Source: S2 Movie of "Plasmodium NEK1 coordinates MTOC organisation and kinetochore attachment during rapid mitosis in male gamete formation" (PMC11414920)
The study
The authors use live imaging, super-resolution, expansion and electron microscopy, proteomics and conditional knockdown to ask where NEK1, a NIMA-related kinase, is located and what it does during male gamete formation. In this process an activated male gametocyte copies its genome from 1N to 8N in three rapid rounds of closed mitosis, within about 8 min.

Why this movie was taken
It is part of the basic description of NEK1 location in living cells without knockdown. The parasite expresses NEK1 tagged with GFP at its C-terminus from its own gene (green); DNA is stained with Hoechst (blue). One panel shows one male gametocyte, 3 to 4 min after activation, a period the authors assign to the second round of mitosis. Widefield fluorescence, 63x objective. The methods give 5 s intervals for time lapses in general; the file has 17 frames. No clock or scale bar is visible in the frames seen. The methods say that fluorescence fades through bleaching.

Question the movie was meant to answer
Where is NEK1-GFP relative to the DNA in this period, and does its distribution change over time?

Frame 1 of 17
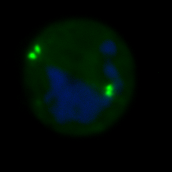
This is a male gametocyte that, once activated, must make eight flagellated gametes within minutes. It copies its genome to 8N in three rounds of closed mitosis, with spindles forming inside an intact nuclear envelope. In *Plasmodium*, earlier work describes a bipartite microtubule-organising centre spanning that envelope: the inner part serves the spindle, and the cytoplasmic part carries the basal bodies from which axonemes grow, two of them still attached to each pole in the second round [PMC8789139]. Each round has to split and separate these centres, so NIMA-related kinases, which promote centrosome separation and spindle assembly in other eukaryotes [PMC5716973], are good candidates for a role. Here NEK1-GFP, expressed from its own gene, is followed relative to DNA to see where it sits and whether it redistributes.

NEK1 is now concentrated in four compact foci arranged as two pairs about 70% of a cell diameter apart. A weak diffuse signal fills the rest of the cell, is fainter over the main DNA mass, and thickens slightly into a band along that mass between the pairs. One pair is still almost fused and abuts the edge of the DNA; the other is more clearly split and lies near the cell margin, apart from visible DNA. This fits two poles from round one, each recently duplicated, though a single still cannot show splitting. The band may be DNA-poor nucleoplasm where the first spindle lay, but no envelope or spindle marker is present. The DNA is one irregular mass, with smaller bodies joined to it by a dim limb beside the DNA-side pair, probably lobes of one nucleus, since gametocyte nuclei are contorted in other work [PMC12092005].

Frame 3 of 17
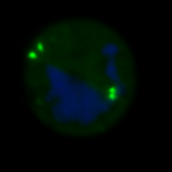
The two NEK1-marked poles are now splitting, which supports the first-note reading of recently duplicated poles, and the marginal pair is ahead. Its two foci move steadily apart by about a third of their spacing in two intervals, roughly 10 s at the stated rate. Most of the movement belongs to one focus, which slides along the cell margin while its partner stays nearly still. The DNA-side pair opens by only about a tenth, so the two poles are out of step within one cell, as other work describes for the later rounds [PMC7340582]. That pair also shifts as a unit with the faint DNA beside it, several times farther than the cell drifts, so the nucleus is probably moving.

NEK1 stays in compact foci rather than spreading between them, as expected if it rides on the organising centres. Microtubules of a new short spindle probably push the sister centres apart, but no spindle marker shows this. The small DNA bodies are joined more clearly by a thin strand, favouring lobes of one nucleus, though focus could also reveal it.

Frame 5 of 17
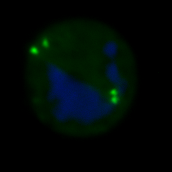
Both pairs of NEK1-marked poles keep separating, and the DNA-side pair is now splitting in earnest. Its foci open steadily by about a quarter, until a clear dip divides them. The marginal pair widens by nearly a fifth but stays ahead, so the two putative second-round spindles elongate together with a lag.

The marginal poles no longer behave as one mover and one near-fixed partner: both travel the same way along the cell margin, the leading one farther. This suggests transport or turning of the whole structure on top of separation. The nearby DNA tip shifts less, so whole-cell drift alone does not explain it. Pushing by spindle microtubules remains the probable cause of separation, unseen here.

NEK1 stays focal. The leading marginal focus dims more than its partner, perhaps leaving focus rather than losing kinase, since bleaching should affect both. The DNA strand to the farthest small body fades by about half, and the dim limb joining the strip to the main mass fades too. Thinning or defocus could do this, so it does not count against connected lobes.

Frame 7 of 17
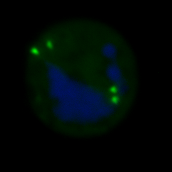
The DNA-side pair is now separating much faster than before, at nearly the speed of the marginal pair. Its spacing grows by about a third in two even steps, leaving a clear gap between the foci. The marginal pair still leads: the DNA-side spacing is what the marginal pair had reached about 25 s earlier, so the second putative spindle seems to follow the first with a delay rather than catch up. Nearly all of the DNA-side movement belongs to the pole nearer the small DNA bodies, while its sister holds its place beside the main mass. The marginal pair widens by about a fifth, mostly in the second step. Its leading pole now heads inward rather than along the cell margin, while the other barely moves.

One pole moving while its sister stays put, in both pairs, suggests uneven anchoring, perhaps through the envelope or attached basal bodies, with spindle pushing still inferred. NEK1 stays on the poles with no detectable spread onto the DNA, whose main mass reshapes but does not divide. The faint strand to the farthest DNA body is slightly stronger again, so its fading was probably a focus effect and connected lobes remain plausible.

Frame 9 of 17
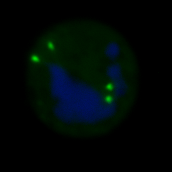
Both pole pairs go on separating, but which pole moves has changed. The marginal pair widens by about a quarter in two even steps, now mainly because the brighter pole, previously almost fixed, slides along the cell margin away from its sister. The DNA-side pair widens by about a fifth, and both its poles shift inward, the one that had held its place moving most. This corrects my idea of one firmly anchored pole per pair: any anchoring must be temporary, or the whole structure is also turning or being carried.

Cell drift cannot explain this, because the DNA-side poles move toward the main DNA mass while the mass itself shifts slightly the other way. Spindle pushing plus motion of the envelope or attached basal bodies is probable, but unlabelled.

NEK1 remains in four compact foci, one now at the DNA edge, with no spread over chromatin. The faint DNA lobe beside them looks fuller, consistent with a connected nucleus changing shape or focus; the main mass remains undivided.

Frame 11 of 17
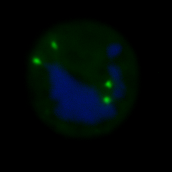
Both putative second-round spindles are still lengthening, and within each pair the poles now move in opposite directions, although one pole does about four-fifths of the travel. The DNA-side pair widens by nearly a third in two similar steps. The pole away from the main mass moves along the strip of small DNA bodies, while its sister stays at the edge of the main mass and slips a little the other way. The marginal pair widens by about a sixth, mainly as the dimmer pole moves inward and away. Opposed movement fits pushing by an elongating spindle better than transport of a whole pair, but the unequal shares point to unequal resistance at the two poles; microtubules remain unlabelled.

The main DNA mass now extends a faint point almost to the brighter marginal pole, which moves toward it. This weakly supports my suggestion that out-of-focus chromatin lies near this pair; attachment is not shown. The nearer DNA lobes look like one continuous strip, favouring a lobed nucleus, and the main mass remains undivided.

NEK1 stays on the poles. The marginal foci dim by about 15% while the DNA-side foci hold steady, and none spreads onto DNA, so a small focus change at the marginal pair is likelier than release.

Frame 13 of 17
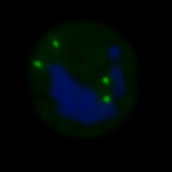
Both putative second-round spindles keep lengthening at a steady pace, with the DNA-side pair widening by about a fifth and the marginal pair by about a seventh. The share of movement changes again. In the marginal pair both poles now contribute equally: the brighter one slides along the cell margin while its sister moves inward and away. In the DNA-side pair, the pole away from the main mass does nearly all the travelling, moving inward away from the DNA strip, while its sister stays at the edge of that mass. Spindle pushing is therefore probably combined with temporary anchoring or rotation.

Faint DNA now bridges the farthest small body to the strip, strengthening the case for connected nuclear lobes, although focus may contribute. The main mass reshapes without dividing.

NEK1 stays in four foci, none visibly splitting again. The marginal foci lie roughly crosswise to their separation axis, perhaps reflecting plate-like organising centres. Most foci dim without spreading onto DNA, as does the diffuse signal, consistent with bleaching; the sliding marginal pole dims most, by over a quarter, so it may also be leaving focus.

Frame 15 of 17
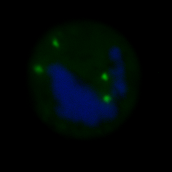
Both putative second-round spindles are still lengthening, with no sign of a plateau. The marginal pair widens by about a seventh in two even steps, and the DNA-side pair by about a sixth. In each pair one pole again does most of the travelling. The outer marginal pole slides along the cell margin past the tip of the main DNA mass, and the DNA-side pole away from that mass moves off from its sister, which stays at the mass's edge. This fits spindle pushing against unequal resistance, such as from the envelope or basal bodies, though none of these is labelled.

The sliding pole dims and broadens more than the others, so it has probably moved out of focus; selective loss of NEK1 cannot be excluded. It also looks rounder, which weakens my plate-like reading of its shape. The DNA tip that pointed toward it has blunted, so the suggested link there gains no support.

The farthest small DNA body now joins the strip more clearly, strengthening the case for connected lobes. The main mass remains undivided, and NEK1 does not spread onto it.

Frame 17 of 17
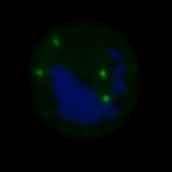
Both putative second-round spindles are still lengthening as the movie ends. The marginal pair of NEK1-marked poles widens by about an eighth and the DNA-side pair by about a seventh. These smaller percentages reflect the longer spindles: each pair covers about the same distance as in the previous interval, so there is no slowing. One pole per pair again does most of the travelling: the outer marginal pole slides alongside the main DNA mass, and the free DNA-side pole moves away from a sister still at the mass's edge.

The previously faded marginal pole is now sharper, while its sister dims, so focus plus bleaching explains the dimming better than selective NEK1 loss. The small DNA bodies form one curved strip, further supporting connected lobes. The main mass smooths but does not divide.

Over roughly 80 s at the stated rate, NEK1 goes from two tight pairs to four well-separated foci beside or away from visible DNA, never spreading over it. This fits a kinase carried on organising centres, though their identity needs a marker. None splits again, so a third round is not seen.

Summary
A male gametocyte copies its genome three times by closed mitosis, and each round needs the microtubule-organising centres to duplicate and separate. NEK1-GFP begins in four foci arranged as two distant pairs, probably the recently duplicated poles from round one. The marginal pair is already distinct, while the DNA-side pair is nearly fused and parts clearly by about 20 s (frame 5; stated 5 s intervals assumed). Both pairs then separate until the movie ends at about 80 s, each widening four- to fivefold, to about 30% and 22% of the cell's diameter. The DNA-side pair speeds up at first; from about 40 s (frame 9) both separate at steady, similar speeds, with no plateau. Two spindles elongating inside one envelope are the likely cause. Microtubules are unlabelled here, but in the paper's S3 to S5 movies of first-round cells, markers of kinetochores (NDC80) and spindle (EB1, ARK2) lie between two separating NEK1 foci. Individual poles slide or pause unevenly, so rotation or temporary anchoring may add to the pushing. The main DNA mass reshapes without visibly dividing, and nearby DNA bodies come to look like one strip. No focus splits again, so neither the end of this round nor the next is seen.

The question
The movie answers partly. NEK1-GFP sits in compact foci beside or away from visible DNA, over a weak diffuse signal that is fainter over the main DNA mass, and no bright signal fills the space between paired poles (frames 1 to 17). The DNA-side pair lies by the DNA, with one pole at or close to its edge throughout. The marginal pair lies apart from it, though its outer pole comes closer late on. Position changes clearly, from two tight pairs (frame 1) to four separated foci (frame 17), but NEK1 stays in foci. The DNA-side foci fade to about 60%, in step with the diffuse signal, which fits bleaching. The marginal foci fade further, to under 40%, probably by also leaving focus, although some release cannot be excluded there. One widefield plane cannot prove pole identity or contact with DNA, and only one cell is shown.

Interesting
First, the DNA-side pair seems to follow the marginal pair's separation with a nearly constant delay of 21 to 26 s: its spacing from frame 6 onward matches the marginal pair's four to five frames earlier. Spindles may start independently, then elongate by one shared programme. Later rounds are known to be non-synchronous [PMC7340582]. Confidence is moderate, since depth is unmeasured. Fast 3D tracking in many cells, with a spindle marker, would test it.

Second, the marginal poles separate with no visible DNA between them. Earlier work places spindles at the inner face of the nuclear envelope [PMC7340582], and in S3 to S5 the spindle lies along the edge of the DNA rather than within it, so this pair may span a DNA-poor nuclear lobe. The weak NEK1 band running from it along the main mass in early frames could be the same compartment. Confidence is low. Imaging kinetochores, microtubules and the envelope together, or expansion microscopy, would show which.

Third, poles alternate between moving and holding still, suggesting changing anchorage, perhaps through basal bodies or axonemes, which remain attached to the poles in other work [PMC8789139]. Confidence is low, because rotation could mimic it. Co-imaging a basal-body marker, then disrupting basal-body assembly, would test this.

Hoechst signal rises by about a fifth while NEK1 fades, but this is not evidence of replication: it rises even more in S1, so dye uptake is a sufficient explanation.

